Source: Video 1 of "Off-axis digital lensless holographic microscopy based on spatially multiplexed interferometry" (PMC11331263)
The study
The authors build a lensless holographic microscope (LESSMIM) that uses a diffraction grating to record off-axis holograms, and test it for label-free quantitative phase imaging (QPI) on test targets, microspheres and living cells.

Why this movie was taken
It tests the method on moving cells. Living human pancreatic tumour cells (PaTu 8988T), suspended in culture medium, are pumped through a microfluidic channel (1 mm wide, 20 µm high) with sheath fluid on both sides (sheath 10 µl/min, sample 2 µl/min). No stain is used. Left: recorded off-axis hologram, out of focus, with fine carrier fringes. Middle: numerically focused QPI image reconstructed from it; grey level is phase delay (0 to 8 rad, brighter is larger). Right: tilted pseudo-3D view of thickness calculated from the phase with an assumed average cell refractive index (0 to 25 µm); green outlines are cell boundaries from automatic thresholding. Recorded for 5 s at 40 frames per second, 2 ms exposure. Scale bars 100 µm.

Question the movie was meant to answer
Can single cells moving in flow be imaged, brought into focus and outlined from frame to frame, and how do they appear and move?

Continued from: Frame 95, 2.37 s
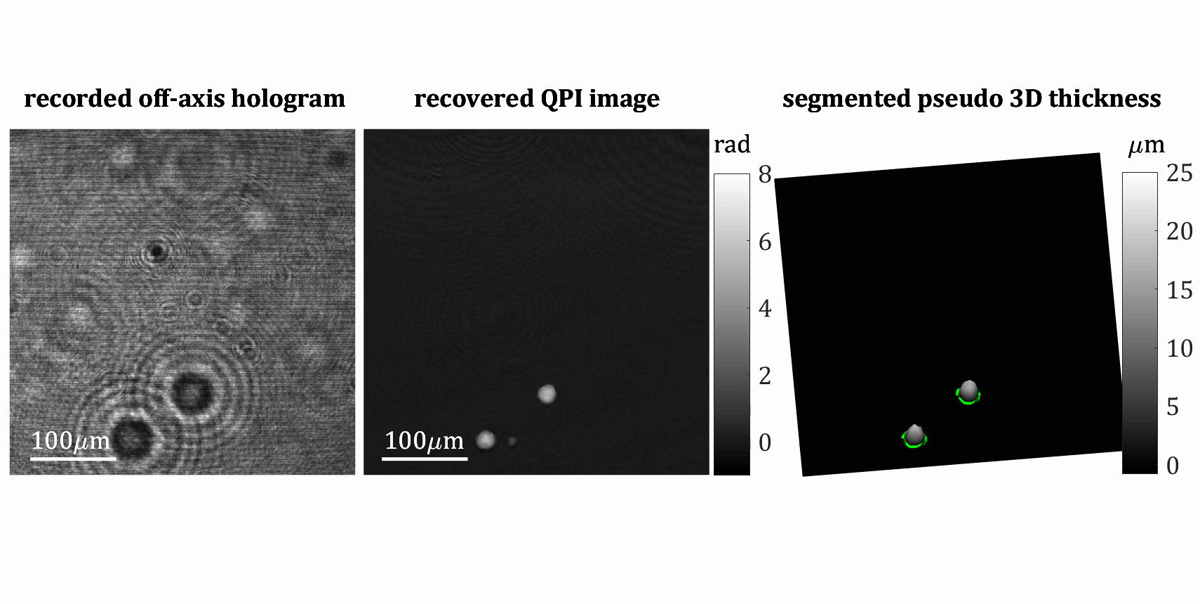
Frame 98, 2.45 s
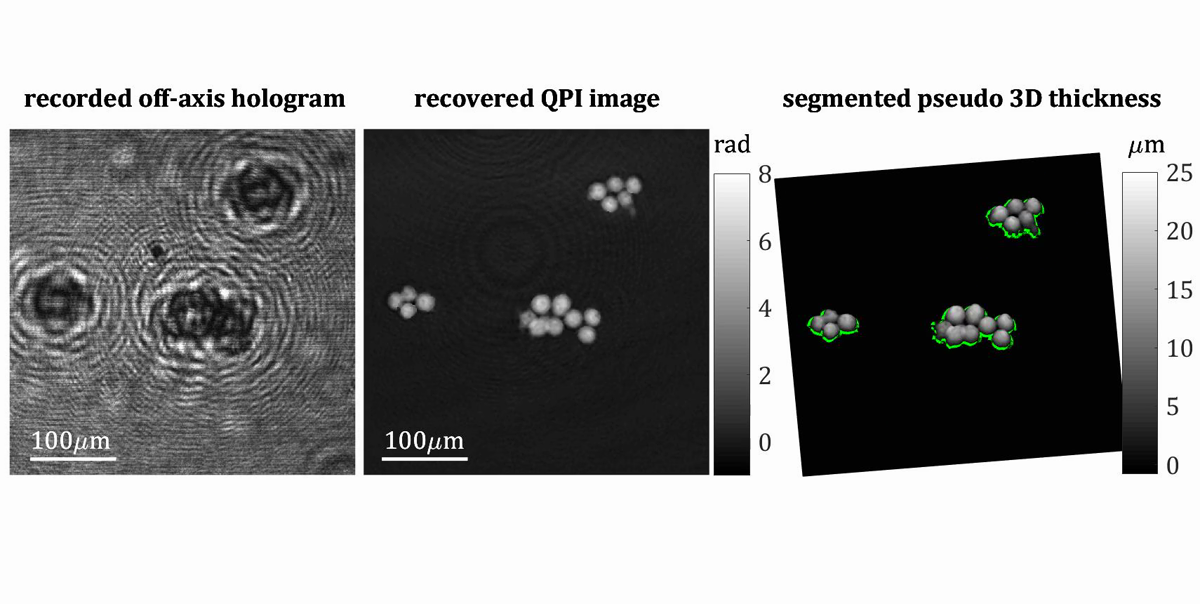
The flow is delivering the cells in bursts. After the two single cells, one lone cell passed, then a four-cell cluster, and now about 17 cells arrive together as a quartet, a group of five and a chain-like group of about eight. Random arrival of independent cells would rarely give such swings. Clusters probably travel in patches, perhaps because they settle faster than singles in the syringe or tubing, or because a larger aggregate broke up upstream. Neither is visible here, and the present quartet cannot be securely matched to the earlier one.

The five-cell group encloses a small gap, and the eight-cell group joins a denser part to a three-cell arm, so neither has compacted into a sphere. At one end of the larger group, a ragged, weakly delaying member may be a damaged cell that has lost dry mass. Lysed cells can release sticky DNA that clumps suspensions, so adhesion molecules need not be the only glue; this movie cannot distinguish them.

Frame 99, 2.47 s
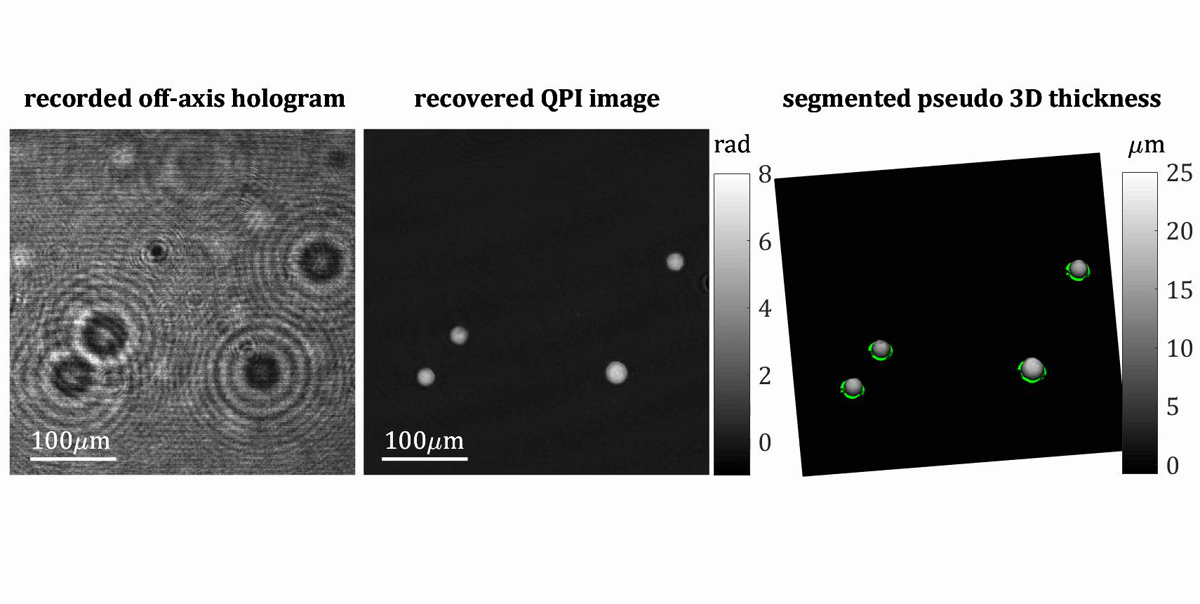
The flow has replaced the 17-cell burst with four separate, rounded cells. The clusters probably left intact, because breaking up would be expected to leave many more loose cells and fragments, and no free debris is evident in the phase image. The patch of clusters I proposed must therefore be short, or the burst was just a chance overlap of a few aggregates. Even the closest newcomers are about 60 µm apart, so this part of the suspension is well dissociated and clumping is uneven.

One cell is larger, about 26 µm across against roughly 20 µm for the others, and delays light more. If all were spheres, that would mean about twice the volume, which would fit a cell late in its cycle beside younger ones, although tumour cells also vary in ploidy. In a 20 µm channel it should be slightly flattened, so the doubling is only a rough estimate. Its single smooth phase peak gives no sign of division.

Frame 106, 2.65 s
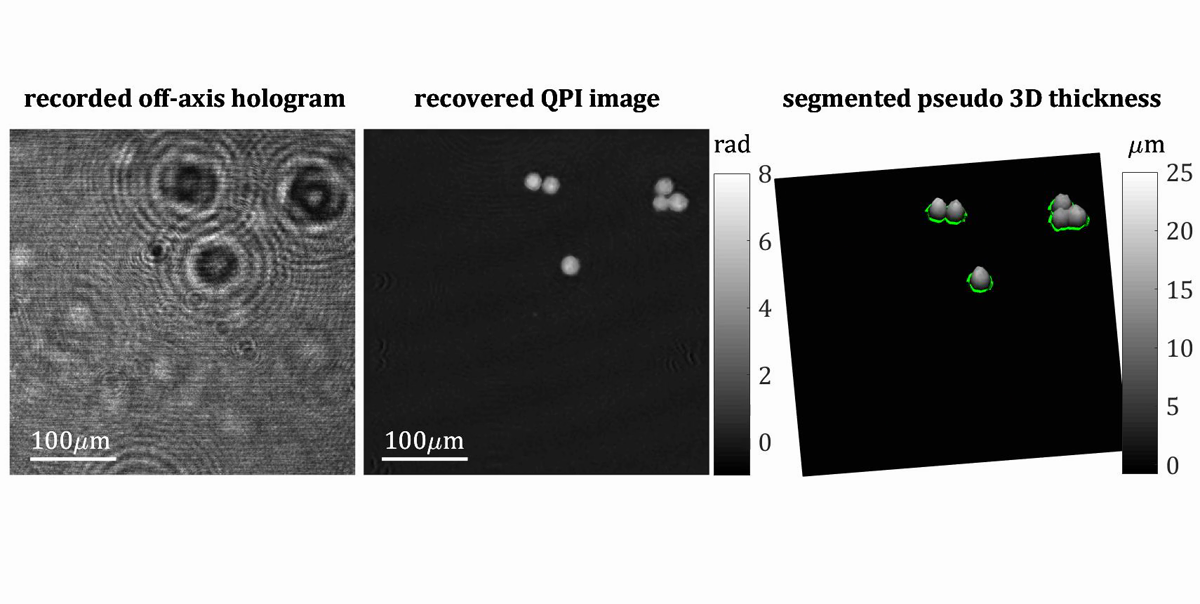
The stream runs thin and then thickens again: after the four separate cells, six successive views each hold only one or two rounded cells (two at 2.55 s), and now a pair, a compact trio and another single arrive together. Two of the lone cells, at 2.50 and 2.58 s, lie about 50 µm apart along one axis, but they are not one slow drifter, because different positions are occupied between them. The pair and trio were absent moments before, so they probably arrived already joined. This supports uneven clumping, although the unbroken run of occupied views suggests that empty frames were left out: at about 1.4 cells or groups per view, random spacing should leave many views empty. The lull's length and the burstiness I proposed are therefore unreliable.

The pair's centres are about 21 µm apart, roughly one diameter, so its cells barely flatten against each other. Two trio members are only about 18 µm apart, suggesting a smaller cell or a broader contact, which stronger adhesion, lower cortical tension or crowding could produce. All keep distinct phase peaks, so none has visibly fused.

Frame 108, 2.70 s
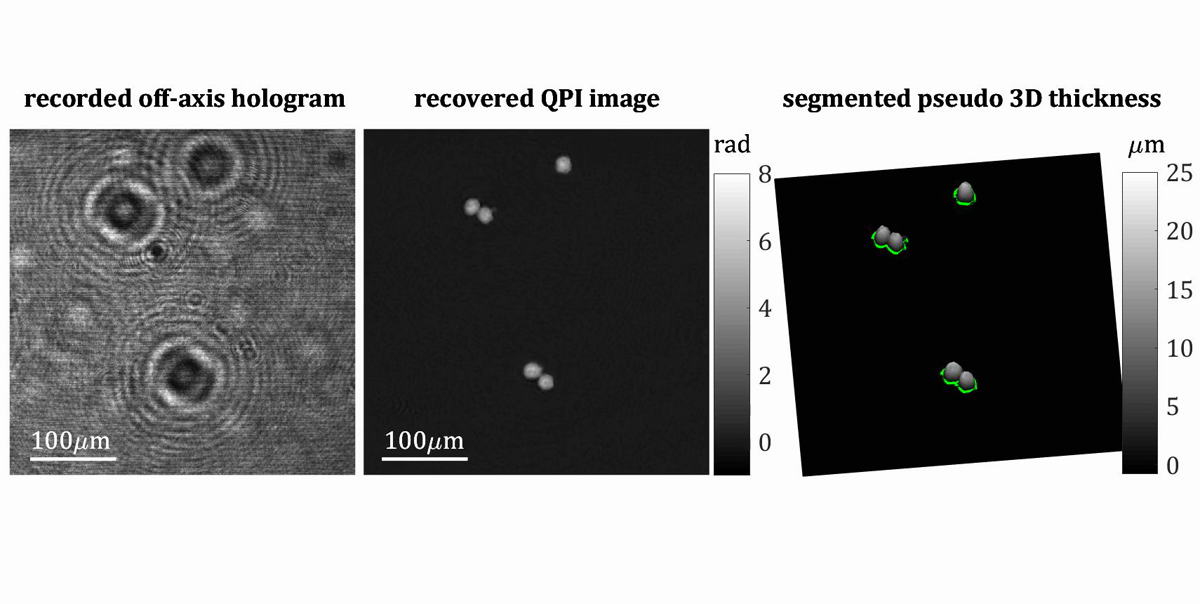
The flow is still carrying doublets that look separate: one pair passes alone after the earlier six cells leave, and now two pairs and a single cell are present. The pair seen alone lies about 65 µm from the lower current pair and tilts differently, so it might seem to have drifted and turned. Cells that nearly fill the channel should move at similar speeds, though, and that same shift would have put the other pair and the single cell in the earlier view, where both are absent. They are probably separate arrivals.

Members of the current pairs lie about 18-20 µm apart, near one diameter, with rounded, distinct phase peaks. That suggests narrow contacts, with cortical tension resisting spreading of one cell onto the other. Their size and phase are similar enough to fit recent daughters, but incomplete dissociation would look the same. The two pairs tilt alike, within about 10°; flow alignment is possible, but two pairs could easily match by chance.

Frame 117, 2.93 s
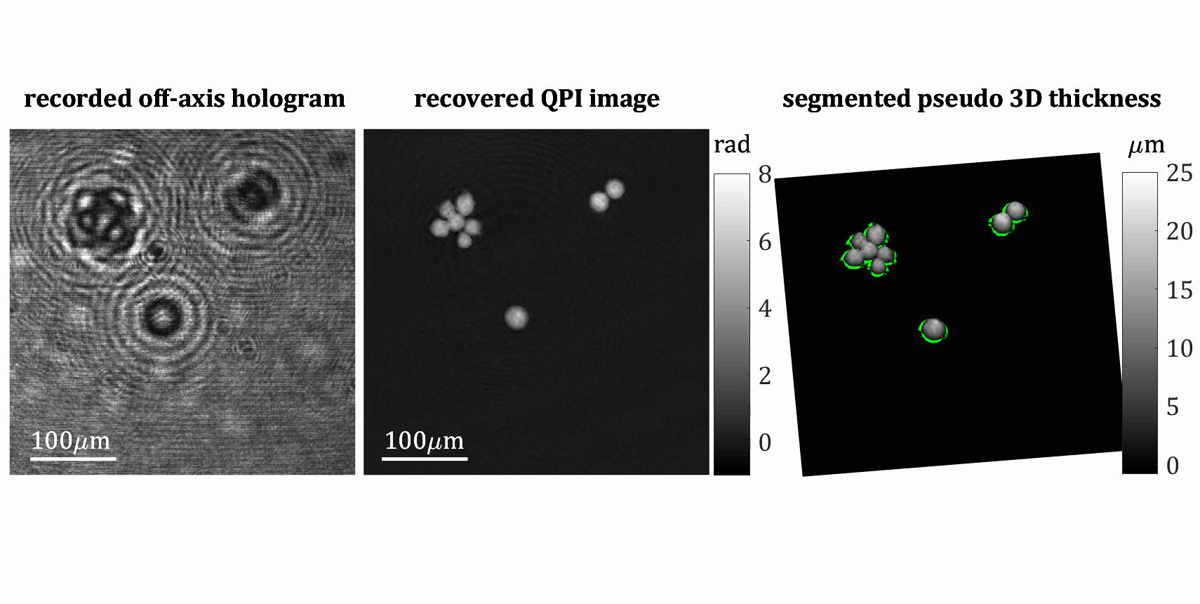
The flow is still bringing separate cells and ready-made clusters in quick turnover. Six well-spaced single cells passed at 2.83 s, followed by a trio and then a quartet, and now a six-cell rosette arrives with a pair and a lone cell. The six singles probably did not gather into the rosette, because the intervening views hold other groups.

In the rosette, five cells surround a central one, mostly about one diameter away. Gaps remain between the outer cells, so each seems held mainly through the centre, which suggests limited compaction. The lone cell is about 26-28 µm wide with a broad phase top, as expected if the 20 µm ceiling flattens a large cell.

At 2.85 and 2.88 s, single cells each carried a small sideways projection, perhaps a bleb, membrane tether or attached fragment.

The pairs at 2.78 and 2.93 s tilt opposite to those at 2.70 s, weakening the flow-alignment idea I raised.

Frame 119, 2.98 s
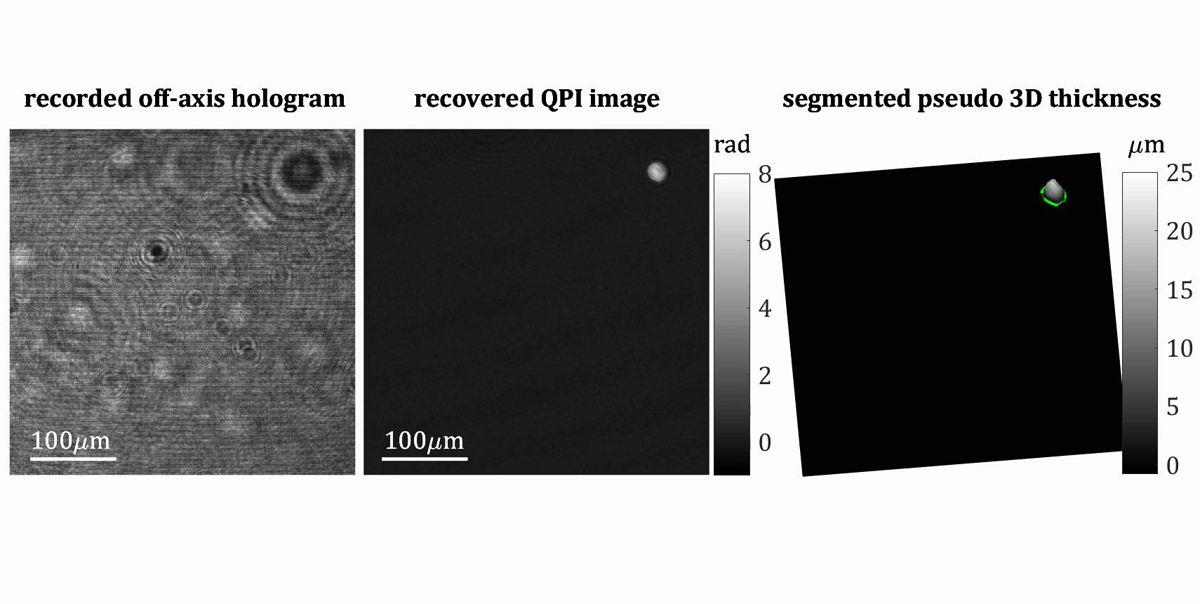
The flow has swept away the nine cells seen at 2.93 s and brought first an unequal pair with a single cell, then one lone cell, so the suspension again swings from clustered to sparse. At 2.95 s, the single sits almost where the earlier pair lay, and the new pair where the large lone cell lay. That might look like one cell detaching and another attaching, but the rosette vanished at the same step, so these are more likely separate arrivals. The last cell is probably not the previous single either, because the same displacement would have kept the pair in view.

The pair's members differ in size and phase delay, which fits unrelated cells stuck together better than equal daughters of a recent division.

The current cell is compact, with a pointed, slightly off-centre phase peak. A dense nuclear or granular region could produce this, but phase noise could too; the spike is not a surface protrusion by itself.

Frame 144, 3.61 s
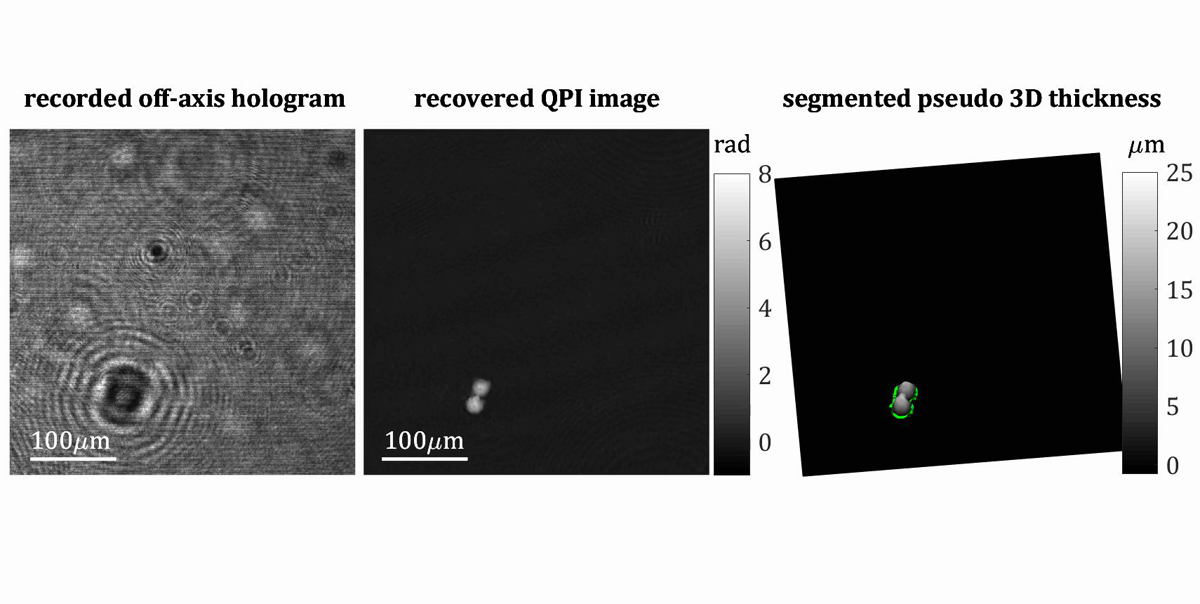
The stream still mixes single cells with small clusters. Lone rounded cells fill most views, but a trio with a single passes at 3.06 s, an open four-cell group at 3.13 s, an unequal pair and then another quartet at 3.23 and 3.26 s, a pair with two singles at 3.43 s and a trio with a single at 3.46 s, before pairs at 3.51, 3.54 and now 3.61 s. None of these clusters exceeds four cells, so larger aggregates are absent here, by chance or because clumping is uneven. The 3.13 s group is a triangle with a fourth cell joined at one corner, again loosely packed.

The pairs at 3.51 and 3.54 s are probably not one tumbling doublet: the second delays light less, and a body about 13 µm across travelling with it had no counterpart in the earlier view. That body, and one of about 8 µm lying free beside a cell at 3.48 s, go unoutlined; they could be small cells, shed blebs or apoptotic fragments. Nor can a change from single to pair be one cell dividing, because furrowing and daughter separation take minutes.

The current pair's centres are about 20 µm apart, close to one diameter, so the contact is narrow. One member is dimmer and slightly lobed, perhaps from a smaller volume, lower dry mass or a bleb, so the two are not obviously matched daughters.

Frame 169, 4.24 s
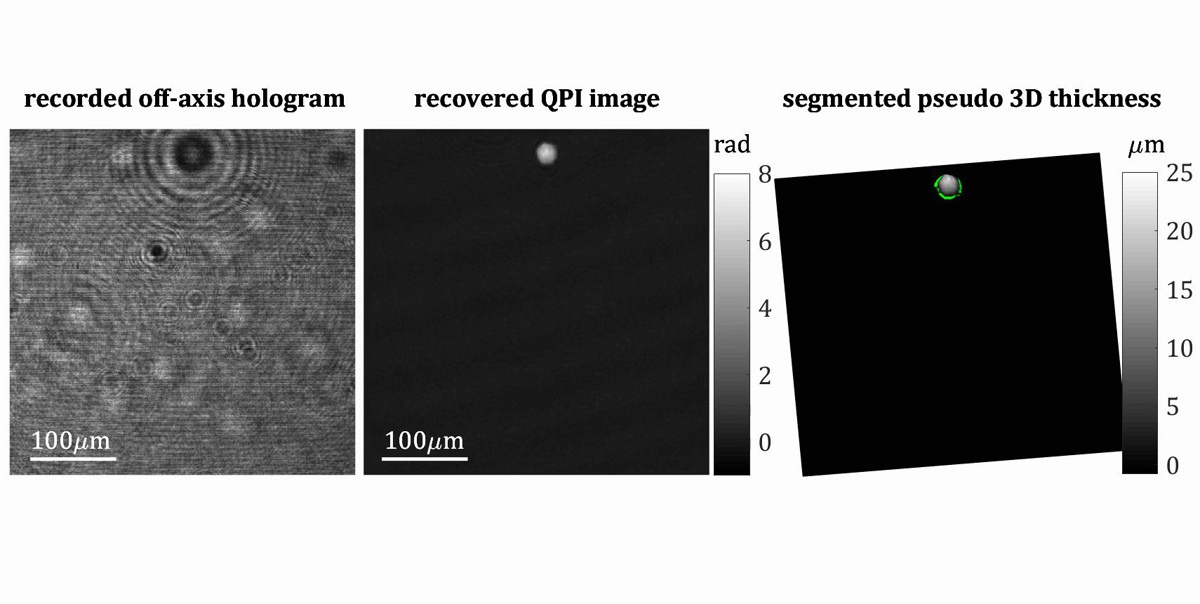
The suspension brings clusters of up to seven cells and two more very large bodies before returning to a single cell. A five-cell group with two singles passes at 3.64 s, a row of three at 3.69 s, a seven-cell raft at 3.84 s and a five-cell group at 4.19 s, with pairs and singles between. Members keep separate phase peaks. The trio at 3.71 s is a repeat of the 3.46 s view, not a new arrival.

At 3.74 s a smooth, round body about 37 µm across travels with two ordinary cells, and at 4.09 s another of about 30 µm. Neither shows internal boundaries, so single giant cells, perhaps polyploid, now seem likelier than tight aggregates. Their total phase, which scales with dry mass, is about four and three times that of a typical cell. Their central delay, near 7 rad against 4.8 rad, is more than flattening beneath a 20 µm ceiling should give, so their contents may be denser or the channel higher than stated.

Singles at 4.17, 4.19 and 4.22 s lie within about 15 µm of each other and look alike. They could be one slowed or briefly stuck cell, but the position doubles back, the last carries small side bodies, and a five-cell group appears in only one of these views, so separate arrivals remain possible. The current cell is about 24-26 µm across with a broad phase top, which slight flattening would fit.

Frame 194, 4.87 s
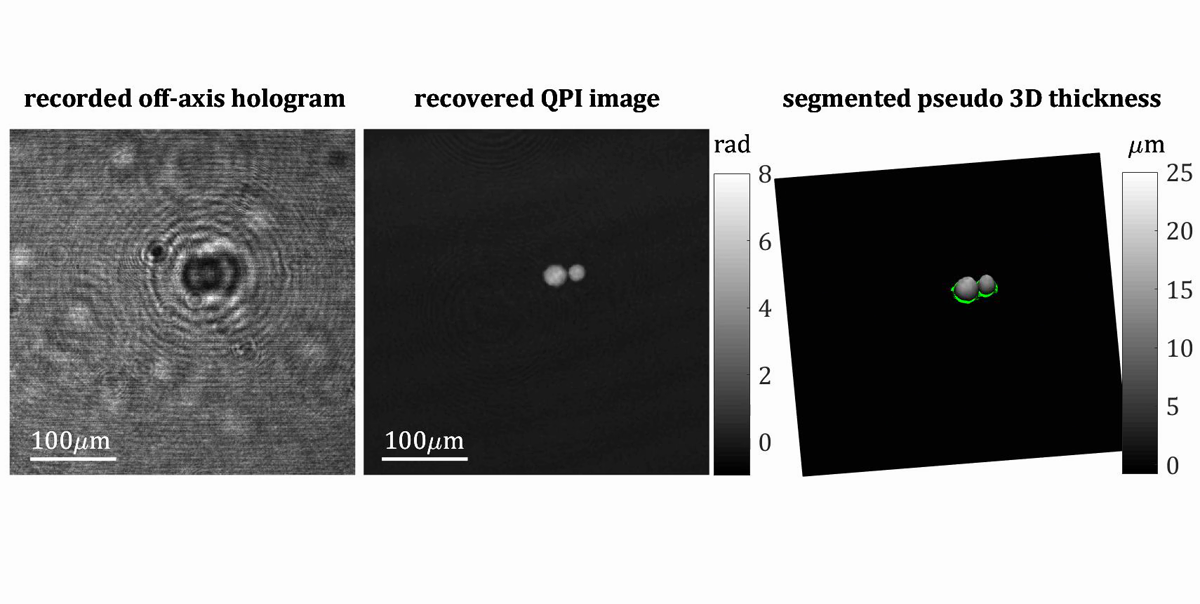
The suspension mixes single cells with doublets and an occasional quartet: pairs pass at 4.29, 4.34 and 4.44 s, quartets at 4.39 and 4.80 s, and mostly single cells otherwise, before another pair now. Centre spacing, about 18 µm at 4.34 s and 24 µm at 4.44 s, suggests distinct pairs rather than one tumbling. From 4.34 to 4.67 s every arrival lies on one side of the field, roughly 200 µm from the cells just before, while positions along the other axis stay scattered. The sample stream has probably swung sideways between its sheaths, which again suggests that the flow runs along the other axis. The singles do not trace one path, so they are probably separate arrivals.

At 4.60 s a compact cell about 27 µm across delays light unusually strongly, with about twice the typical total phase. A cell late in its cycle, with doubled dry mass, would fit, although ploidy differences or unusually dense contents could look the same.

The current pair is unequal, about 27 µm against 20 µm across, with centres about 25 µm apart, so the cells barely touch. That mismatch fits unrelated cells adhering, or incompletely dissociated neighbours, better than recent equal daughters. The larger cell delays light only about a fifth more than its partner and has a broad, textured top. The 20 µm ceiling may limit its thickness, or its cytoplasm may be more dilute; phase alone cannot separate these.

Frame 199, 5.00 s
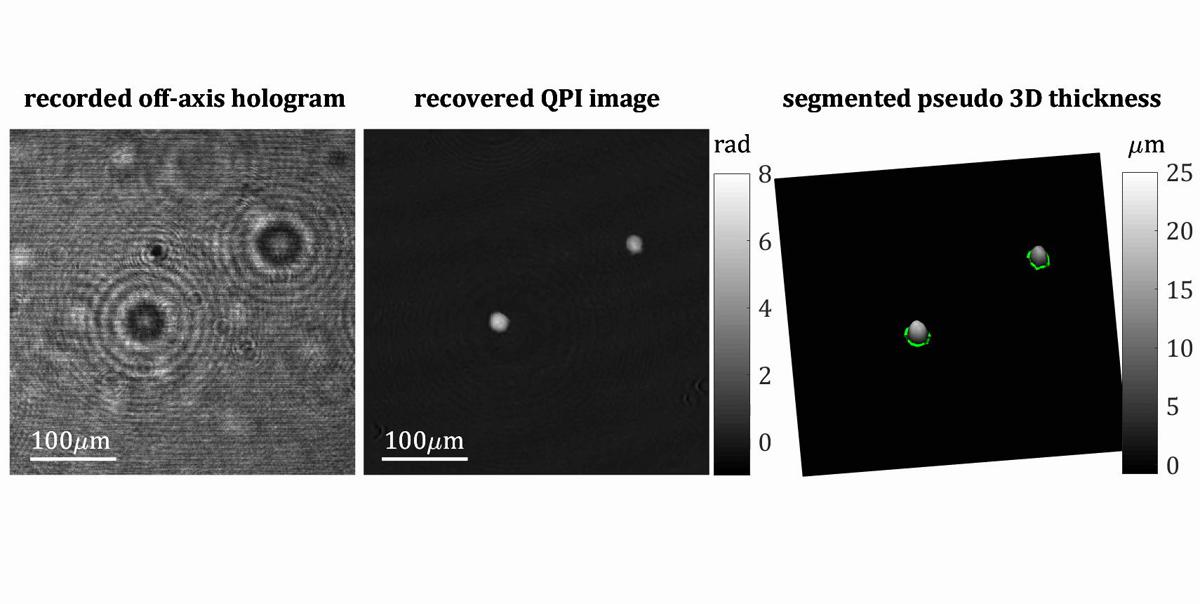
The stream ends the recording sparse: the unequal pair leaves, four views each hold one rounded cell, and now two singles lie about 180 µm apart. These are not the pair's members separated, because neither partner can be followed through the intervening views. The lone cells do not trace one straight path either: they happen to advance along one axis, but their position on the other axis jumps back and forth by about 100 µm, so they are probably separate arrivals.

Of the last two cells, one is slightly larger and delays light more, suggesting greater thickness or dry mass. The other has an uneven edge, perhaps a small bleb or threshold noise. At 4.97 s a tiny, faint speck, unlike a cell in size, also goes unoutlined; it is probably debris or noise.

Over the whole recording, the cells stay compact with separate phase peaks even in clusters, so none visibly spreads, fuses or divides. Individual cells are outlined when well separated. The sideways-wandering stream suggests a flow axis, but neither speed nor direction along it can be established, and phase alone does not show viability.

